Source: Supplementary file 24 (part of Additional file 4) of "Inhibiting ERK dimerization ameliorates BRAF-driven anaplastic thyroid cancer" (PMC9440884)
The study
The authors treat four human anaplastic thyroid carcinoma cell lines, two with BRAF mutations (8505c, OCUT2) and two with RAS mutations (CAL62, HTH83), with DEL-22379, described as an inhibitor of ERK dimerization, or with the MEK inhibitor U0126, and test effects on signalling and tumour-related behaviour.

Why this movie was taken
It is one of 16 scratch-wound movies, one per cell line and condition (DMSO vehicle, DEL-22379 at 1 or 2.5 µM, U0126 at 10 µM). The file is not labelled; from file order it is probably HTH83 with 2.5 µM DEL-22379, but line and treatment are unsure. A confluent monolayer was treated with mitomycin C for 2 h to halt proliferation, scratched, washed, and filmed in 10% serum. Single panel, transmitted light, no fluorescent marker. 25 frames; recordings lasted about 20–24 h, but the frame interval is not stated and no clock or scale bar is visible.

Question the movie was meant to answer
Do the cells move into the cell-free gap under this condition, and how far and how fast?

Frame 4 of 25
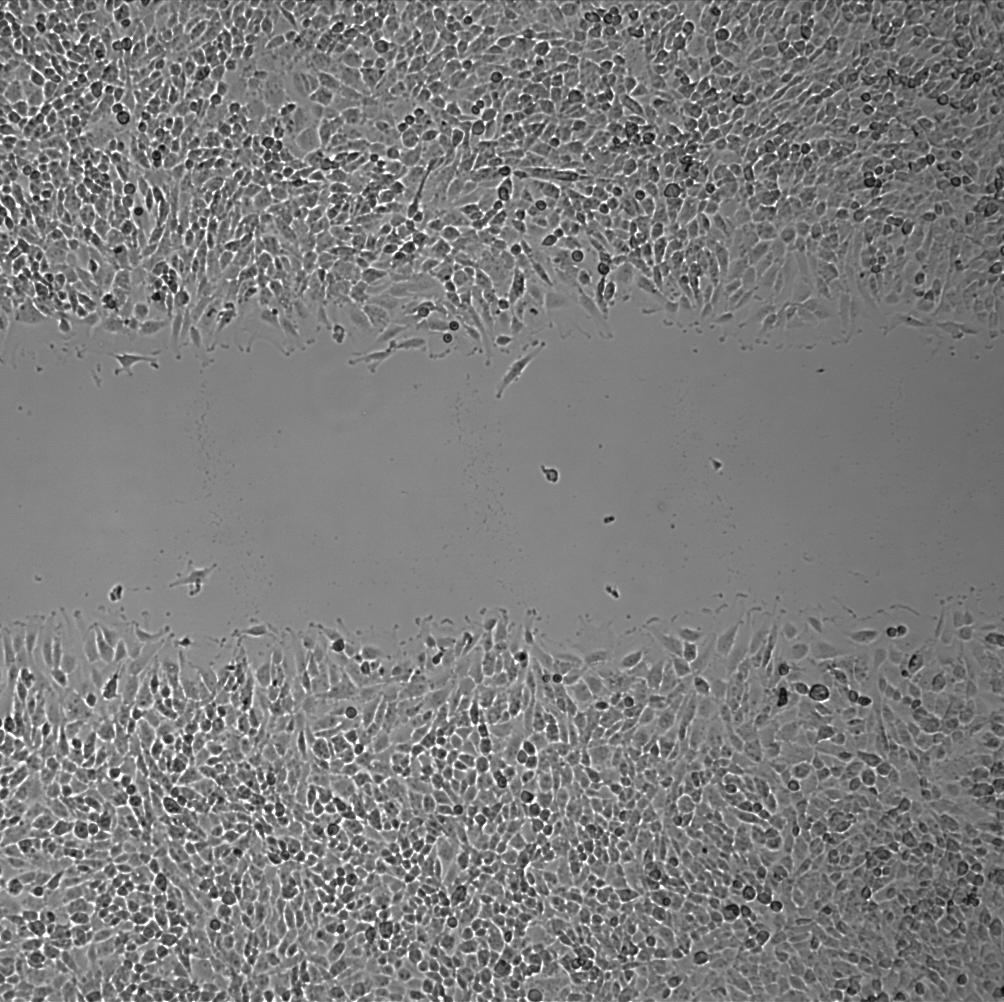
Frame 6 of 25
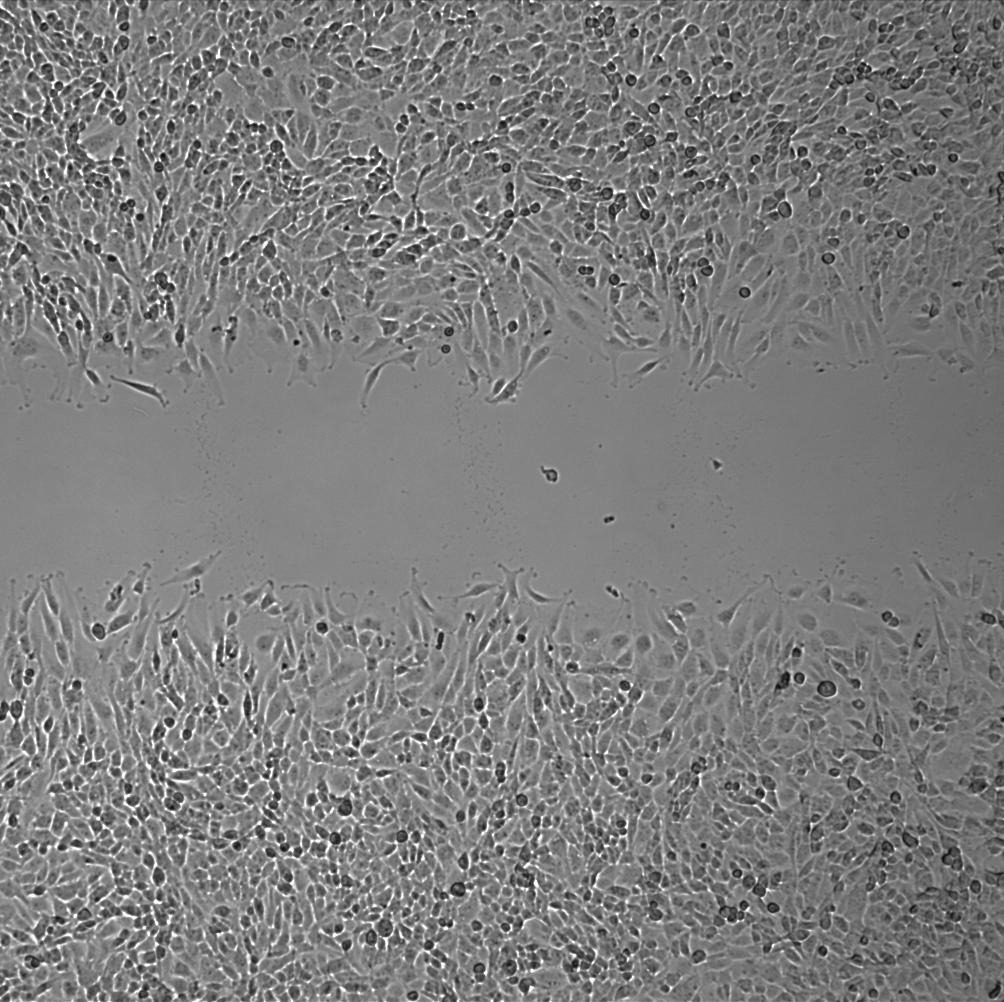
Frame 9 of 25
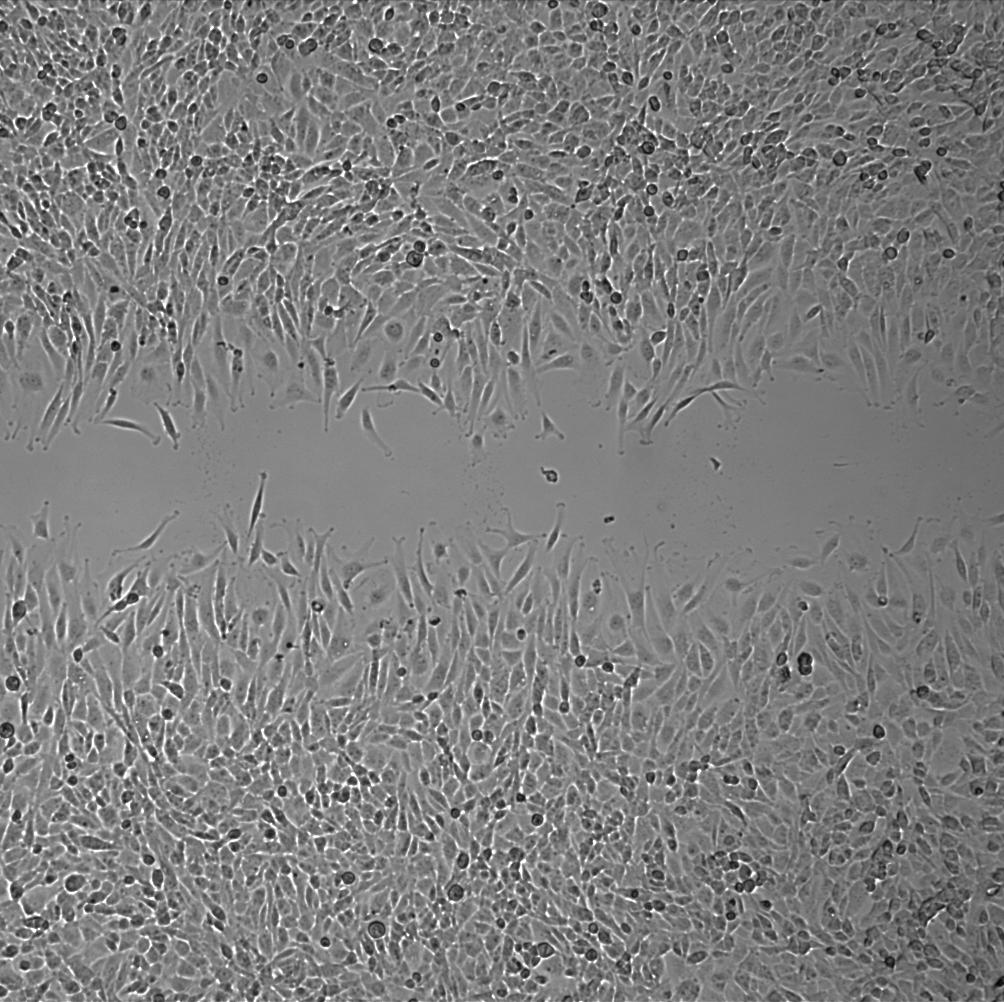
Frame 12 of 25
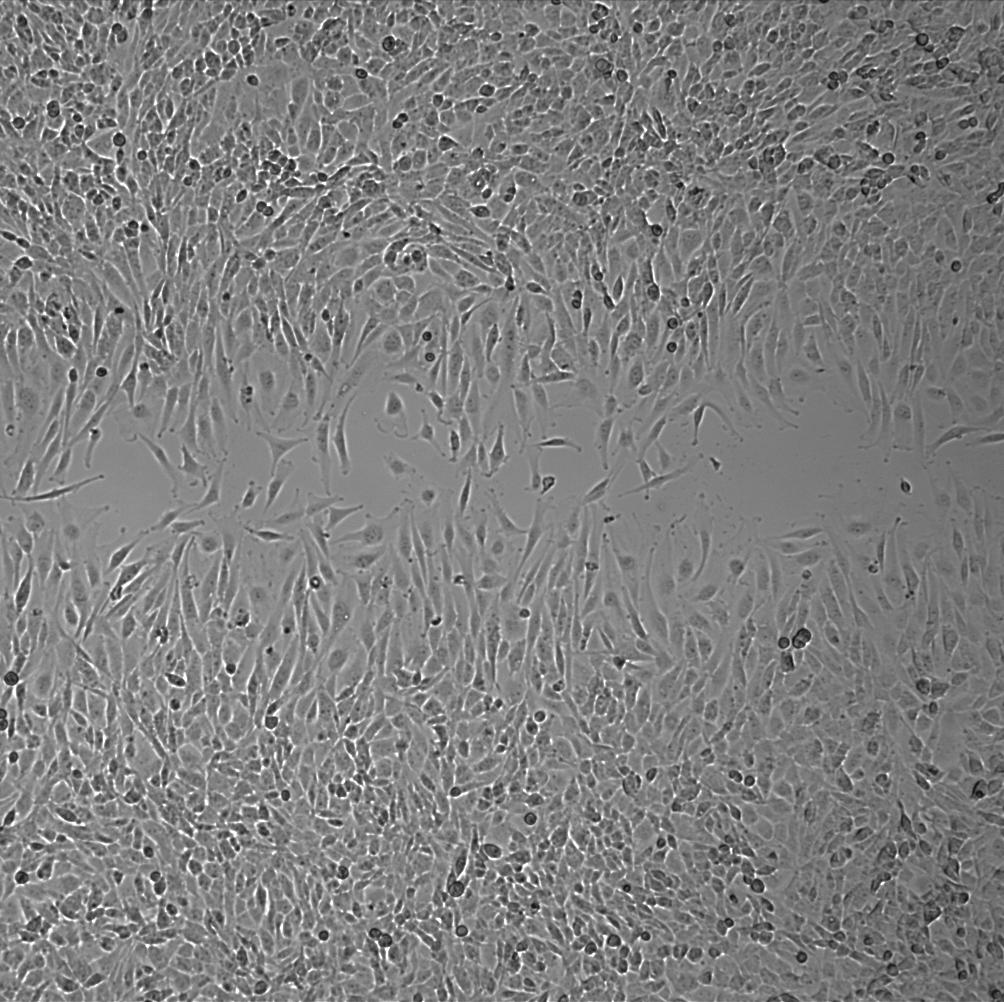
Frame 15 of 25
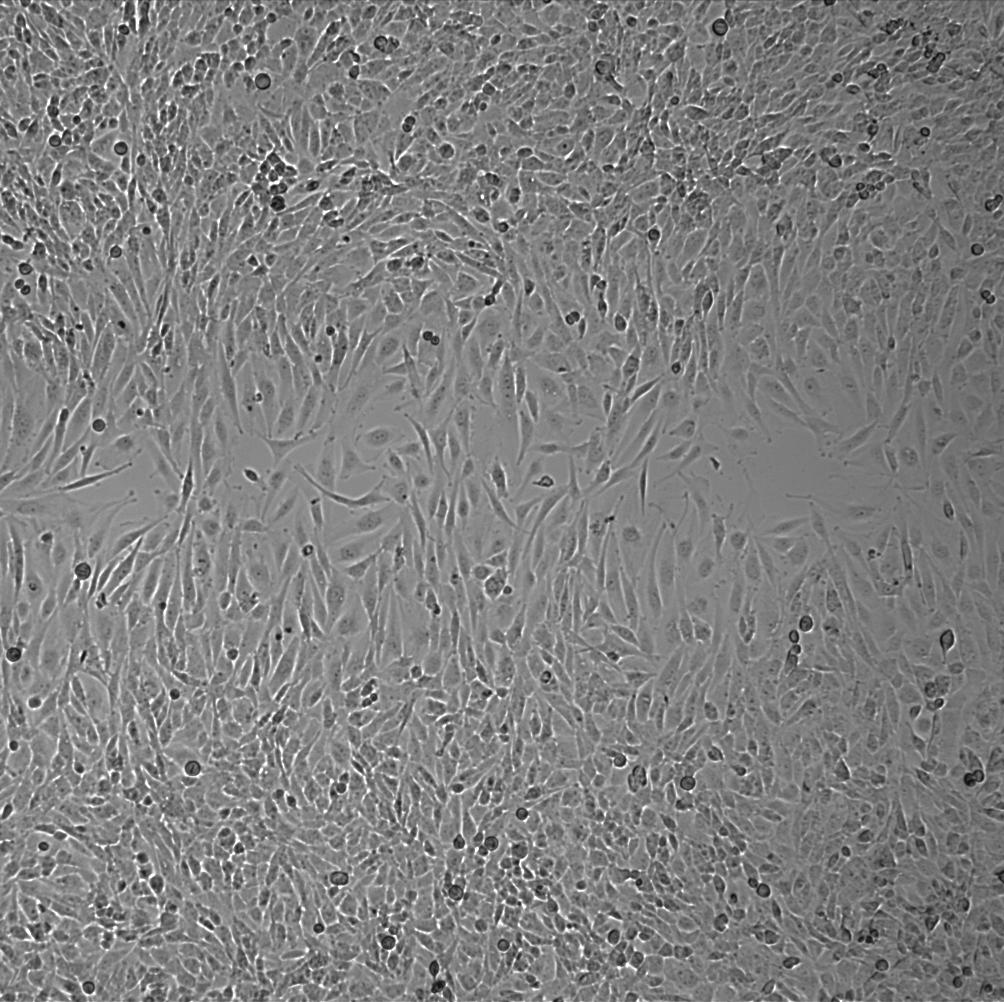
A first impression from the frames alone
Bodies carried by the sheet stop moving within a few frames of local contact between the fronts, suggesting a mechanical on/off switch for tissue flow. Two persistent bodies can be followed by eye and act as accidental tracers. The ring-like one moves steadily toward the gap from about frame 4 to frames 15-16, then creeps only slightly until frame 25. The deeper round cell starts farther back, covers less distance and plateaus at about frames 17-19. The sheets merge across the centre and much of the left at about frame 15. The notes describe fading advance and say cells deep in the sheets hardly moved. The tracers suggest that rows behind the front did flow, and that this flow ended fairly sharply after contact, possibly later in the deeper rows. Weakly cohesive cells that crawl independently would be expected to keep mixing or slow gradually. A sharp stop that spreads backward suggests coupling through contacts or loss of free space. Positions are by-eye readings from two objects.

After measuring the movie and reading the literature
Sheet slowing is not timed by front contact
A speck carried by the lower cell sheet does stop abruptly near the time the wound closes there, but only 18 of 46 abruptly slowing sheet patches did so near local contact, about what chance gives, and sheets in three films whose wounds stay open slow by a similar fraction.

Do the cells behind a closing wound edge stop because the two fronts meet? The first reader followed two bodies by eye and proposed a mechanical switch spreading backward from the seam. The test that this needs, many patches aligned to local contact, came out against a sharp switch but leaves room for a small local effect.

One of the two bodies stops sharply. The small ring-shaped one rides the lower sheet at about 8.6 px per frame, stops at frames 15-16 near local closure, then creeps at 1.3. The rounder cell near the left border stalls, jumps ahead and settles by about frame 19; a step fits no better than steady slowing.

The sheet does not behave like the ring body. Beside it, cells slow from about frame 12, while the body still outruns them; later it lags. It may be debris or a dead cell handed along by crawling cells, judged from its look only.

I followed 108 overlapping patches. Forty-eight slow in a step-like way, so jerky slowing is common; but three films with wounds still open give 35, 36 and 44 of 108. Of 46 step-like slowdowns here, 18 fall within two frames of local contact, 18 earlier and 10 later, which shuffled columns nearly match (p=0.15). Simulated stops at contact gave 52 of 55. Break times show no orderly spread with depth: median frames 14, 16 and 15 at 50, 90 and 140 px.

On average the sheet 50 px behind the front keeps 30% of its early speed by the end; three films not fully closed keep 25-36%. Contact is therefore not needed for most of the slowing.

Results against this reading: closed columns slowed more than open ones in 4 of 4 comparisons within 80 px, and the column test at 90 px is close to significant (p=0.067), though nothing is seen at 140 px. Seven against three columns is thin. Also, a smooth average cannot by itself exclude switches at different times, as simulation showed. A closed film of another cell type could not be measured.

Seen: rear rows flow, and slow mostly without regard to contact. Untested: what causes the slowing, and coupling between cells.

The source paper reports only area at 0 and 20 h (Fig. 3D). Decelerating closure in cancer lines, density-set speed after mitomycin and flow after sheets collide are published. The finding is ordinary.

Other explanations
1. Sharp switch at contact spreading backward (about 5%). For: the ring body stops at 15-16, near local contact; median best break is frame 14 at 50 px and 16 at 90 px. Against: it is 15 at 140 px, with wide overlap (IQR 11-17, 12-18, 13.5-19), so no ordered spread; 18 of 46 breaks come more than 2 frames before contact. 2. Modest, short-range extra slowing after contact on top of general slowing (about 35%, can be true together with the main reading). For: 4 of 4 closed-to-open ratios at 30-80 px lower (0.43/0.57, 0.71/0.78, 0.49/0.69, 0.63/0.89); p=0.067 at 90 px. Against: not significant; at 130 px 2 of 2 go the other way (0.90/0.78, 0.84/0.79). 3. Independent crawling without coupling: cannot tell; rows up to 180 px back move, but PIV cannot separate pulling from independent spreading. Patches that slow jerkily in all four films fit single-cell stop-and-go or matching noise. 4. Artefact of drift or repeated frames: excluded. Poor matching affects early frames most (score 0.27 rising to 0.67), so early speeds are the less certain.

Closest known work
Nearest: PMC7991799 (opened): wound closure decelerates over hours in A549, HT1080 and HaCaT. Same: slowing before closure in cancer lines. Differs: edge position, not flow behind the edge. PMC5990758 (opened): MDCK after mitomycin C; bulk velocity depends on density. Same: non-dividing sheet, rear rows move. Differs: no collision. PMC9276766 (opened): PIV of colliding monolayers; identical tissues reverse velocity shortly after collision. Same: flow around contact. Differs: free outer edges. PMC4109844 (opened): tumour and MDCK wound assays; waves travel backward during free advance; local properties are perturbed on contact. What is left as new: only that this thyroid line shows the same slowing.

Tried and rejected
Automatic linking of dark bodies gave 8 tracks of 12 or more frames, most of them noisy. One upper-sheet body (x 111) also moved in bursts and then stopped, at about frame 12, so abrupt stops of single bodies are not unique to the ring body. PIV on MOESM18 failed: match scores about 0.25-0.3 equal the null (median 0.21, 95th percentile 0.30). The gap mask breaks up late on the right, so contact frames of the three right columns (22-23) were set by hand. The pooled-mean model comparison was demoted after simulation showed it cannot detect unsynchronised steps. No physical speeds are given: scale and interval are not stated.

